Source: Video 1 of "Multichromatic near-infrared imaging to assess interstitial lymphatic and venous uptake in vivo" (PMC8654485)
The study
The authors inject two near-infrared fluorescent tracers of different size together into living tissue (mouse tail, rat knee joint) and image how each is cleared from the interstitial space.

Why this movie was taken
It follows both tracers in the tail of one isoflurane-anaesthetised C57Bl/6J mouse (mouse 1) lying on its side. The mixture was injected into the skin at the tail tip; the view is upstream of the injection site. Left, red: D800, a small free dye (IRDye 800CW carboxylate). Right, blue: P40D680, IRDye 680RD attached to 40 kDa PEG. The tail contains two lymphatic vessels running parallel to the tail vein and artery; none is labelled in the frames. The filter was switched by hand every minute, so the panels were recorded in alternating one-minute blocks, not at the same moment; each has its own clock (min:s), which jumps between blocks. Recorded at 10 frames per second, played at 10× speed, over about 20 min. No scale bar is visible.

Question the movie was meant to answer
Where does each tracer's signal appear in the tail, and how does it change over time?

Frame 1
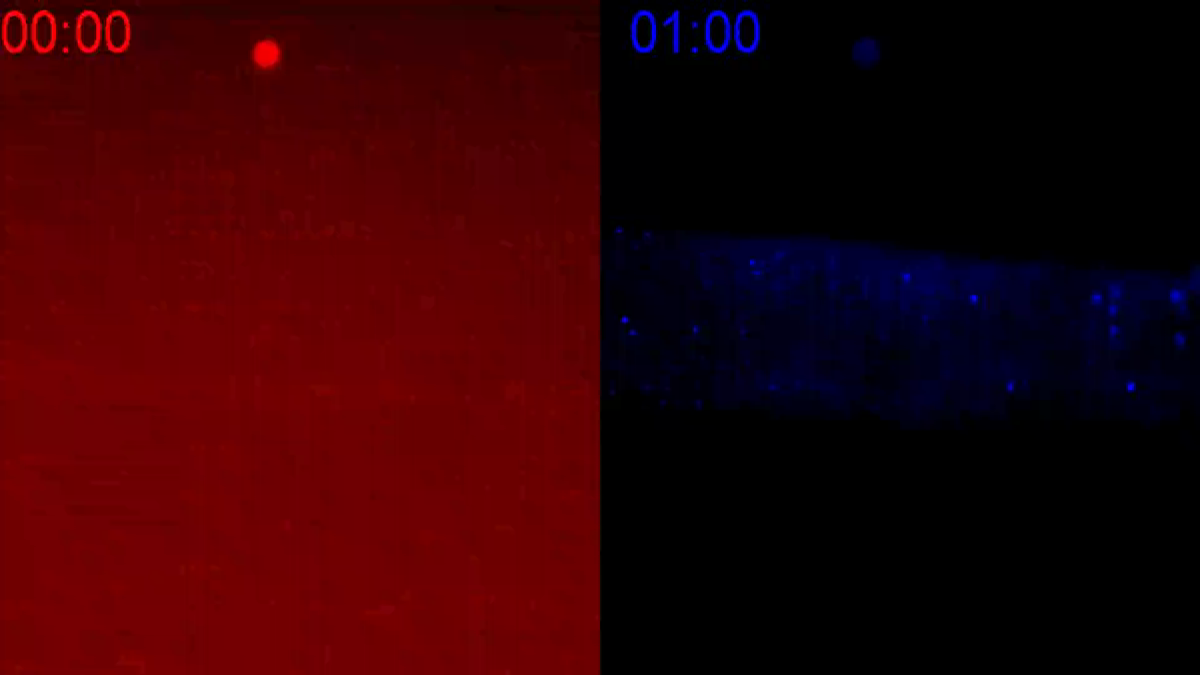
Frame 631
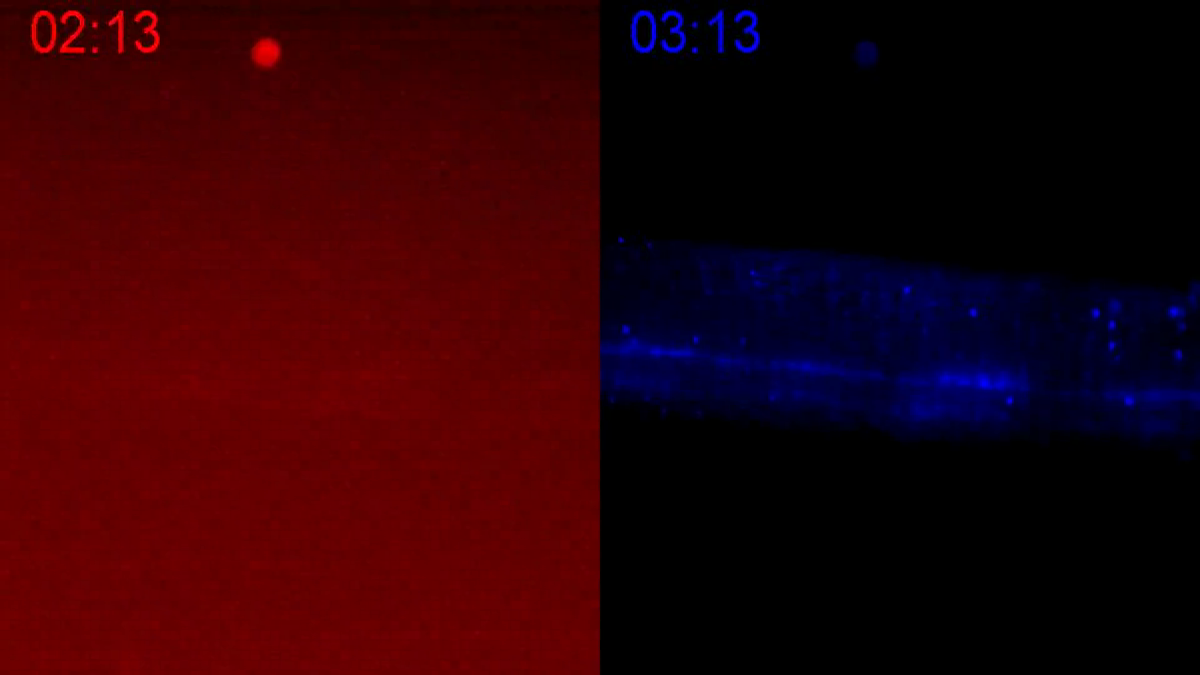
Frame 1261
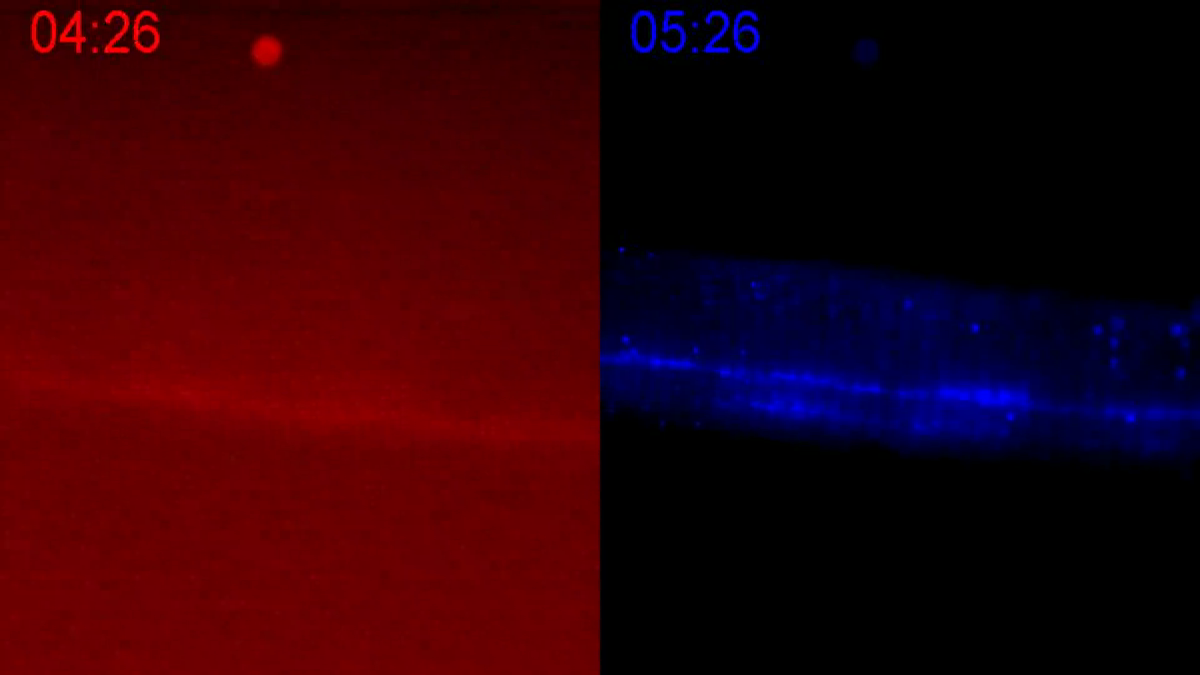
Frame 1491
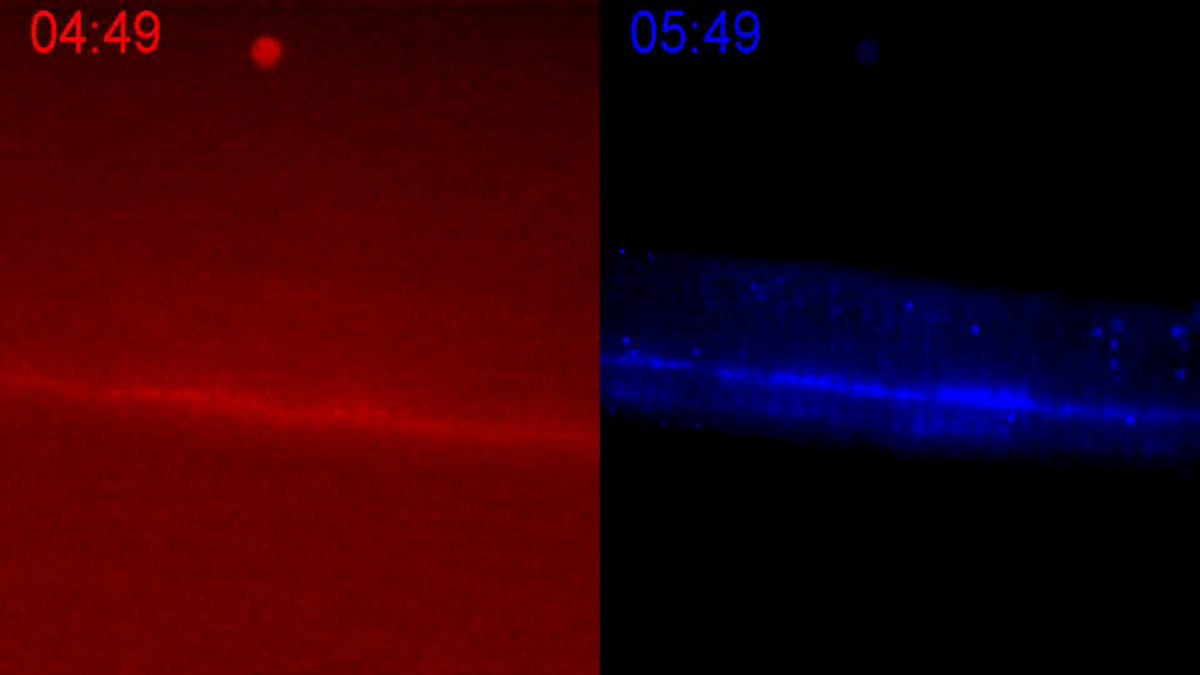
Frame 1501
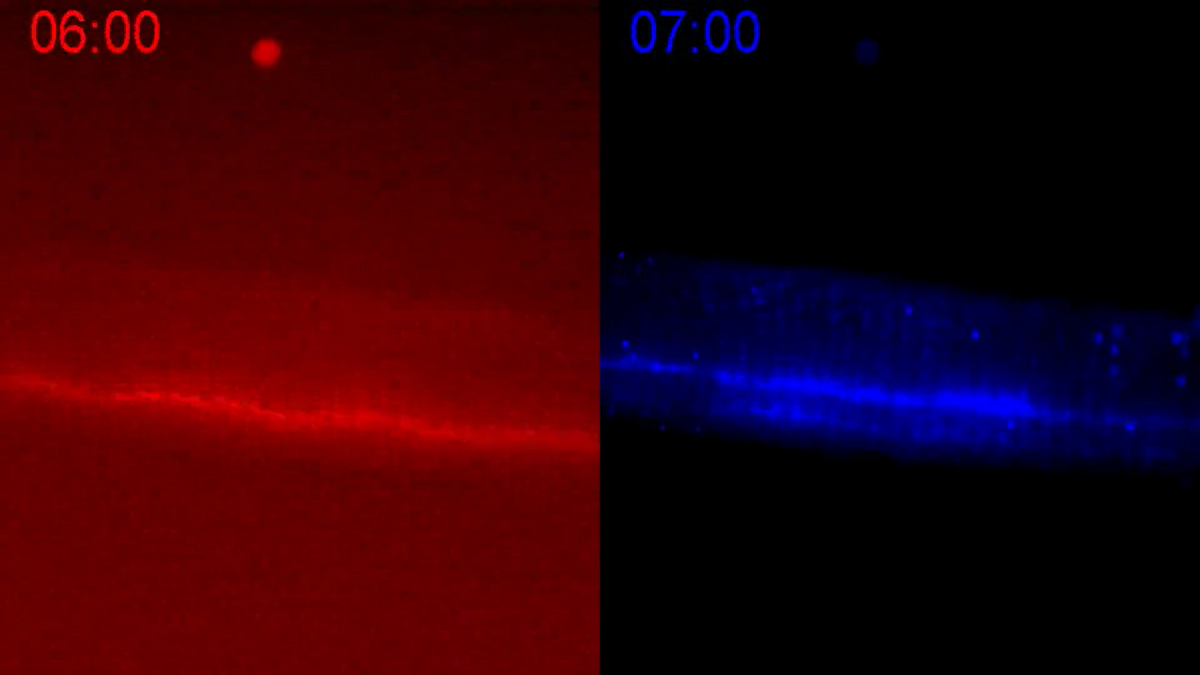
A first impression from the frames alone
D800 appears to use a lymph-like path first, vanish, then return by a different path. Frames: D800 collects faintly near the entry end from about 00:07, moves along the tail by 00:26-00:29, and is barely visible at 02:06-02:49. It returns from 04:05 as a continuous band without a travelling packet. The early streak seems to lie nearer the main P40D680 line than the later band does. P40D680 packets meanwhile pass at 01:13-01:50 and are strong from 03:08. Because the tracers were injected together, lymph carrying polymer would be expected to carry dye as well. Inference: most dye may leave the depot, or the lymph itself, into blood before it reaches this field, so early lymph briefly carries dye and later lymph is depleted of it. High D800 haze could instead hide a weak lymph signal.

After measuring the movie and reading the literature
Small dye briefly rides lymph-like pulses early on
In one mouse tail, the small dye crossed the view in four fading, lymph-like pulses within the first two and a half minutes, and was then overtaken by a steady band that fits dye in the tail vein; the authors already report and explain early small-dye pumping.

What could not be tested comes first. The vessel that carries the small dye cannot be named from this movie: no vessel is labelled, the two channels were recorded a minute apart, and there is no dye swap and no second movie. That the pulses are lymph is an inference.

Lymphatic collectors pump in beats, so a tracer in lymph crosses the view as packets. The first reader saw one faint streak of small dye, thought it vanished, and proposed a later return by another path.

The streak is real. Dye gathers at the right end for about 18 s and then crosses leftward in 3-4 s. It did not vanish: four packets are seen, in 2 of 10 small-dye blocks, at about 00:25, 00:38, 02:06 and 02:22. All four score above each of 70 off-line control maxima, the last only narrowly (2.25 against 1.93), and all four move leftward. Two high scores in later blocks turned out to be whole-line flicker, and the 04:00 block has no significant packet. Sensitivity there is moderate and in the next block poor, so later absence is not proved for weak packets.

The different-path claim is not supported. With drift removed, the early packet lies 11-11.5 rows below the main polymer line and the later band 10.7-13.9. Against my reading, the packet differs from the band in one block by about 3 rows, in the direction the reader saw; but the band shifts as much between blocks. Also against it, the packet is not on the main polymer line, and its speed is too poorly determined to match it to the polymer. A two-line fit hints that dye favoured the second lymphatic, but a single line between the two fits the first packet better.

Bleed-through from the polymer is unlikely: the polymer dye hardly absorbs at the excitation used, although its emission tail reaches the detection window, and the dye-to-polymer ratio falls as polymer rises.

The source paper already says this. It reports some small-dye contractility immediately after injection, attributes it to similar concentrations in blood and lymph, and says blood then dominates. Fig. 3d plots it and Fig. 3c shows it in mouse 2. Only the Fig. 4 caption, which denies packets in this channel, needs a small correction for this movie's first two blocks. The nearest outside work shows two rat-tail collectors filling at different times. I rate the finding as real in part, corrected, and already reported.

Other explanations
(1) First venous pulses of dye (about 14%). For: position overlaps the later band; speed poorly constrained. Against: signal held about 18 s then released in 3-4 s; repeated; the later band has whole-line flicker, not travelling packets.
(2) P40D680 bleed-through (about 2% for the first packet, 10% for the weakest). For: the P40D680 emission tail reaches the 814-851 nm window (Fig. 2b). Against: P40D680 absorbs almost nothing at the 748-789 nm excitation (Fig. 2a); the best D800/P40D680 score ratio falls from 6.3/17.5 to 2.8/45.7 between blocks 0 and 1, though these are display-scaled grey levels a minute apart.
(3) Noise, motion or compression (under 1% for the first packet, about 5% for 721, whose 2.25 is close to the largest of 70 control maxima, 1.93).
(4) Added feature: D800 mainly in the lower lymphatic, P40D680 mainly in the upper (about 20%). For: two-line fit lower/upper 8.2/2.8 for D800 against 3.4/20.5 for the P40D680 packet a minute later. Against: a single Gaussian between the lines fits the first packet better (SSE 69.5 v 98.3; 67.8 v 71.4 with more drift), packet 388 favours two lines instead, and registration error is about 3 rows.

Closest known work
PMC8654485 (source; opened): nearest. Same early D800 contractility followed by a blood-dominated signal, same masking explanation. Left over: 4 packets located in mouse 1's first two blocks, and a position measurement too loose to name the vessel.
PMC3744037 (opened by passages): rat tail, two parallel collectors filling at different times, packets most frequent and fastest at arrival; ICG or IRDye 800CW PEG, not free dye beside polymer.
PMC8491776 (search abstract only): size-dependent solute permeability of mouse collecting lymphatics, ex vivo.
PMC3834911 (search abstract only): lymphatic drainage depends on carrier molecular weight; no packets.

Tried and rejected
Speckle registration gave up to 15 px drift against about 10-12 px from edge and lines; not used. Per-column peaks too noisy. Two-line v one-line fits did not settle the vessel. D800 hits at 1819 and 3115 rejected as non-travelling. Block 2 hits not significant. The earlier statement that D800 speed matches P40D680 is withdrawn: the speed scan is too flat.

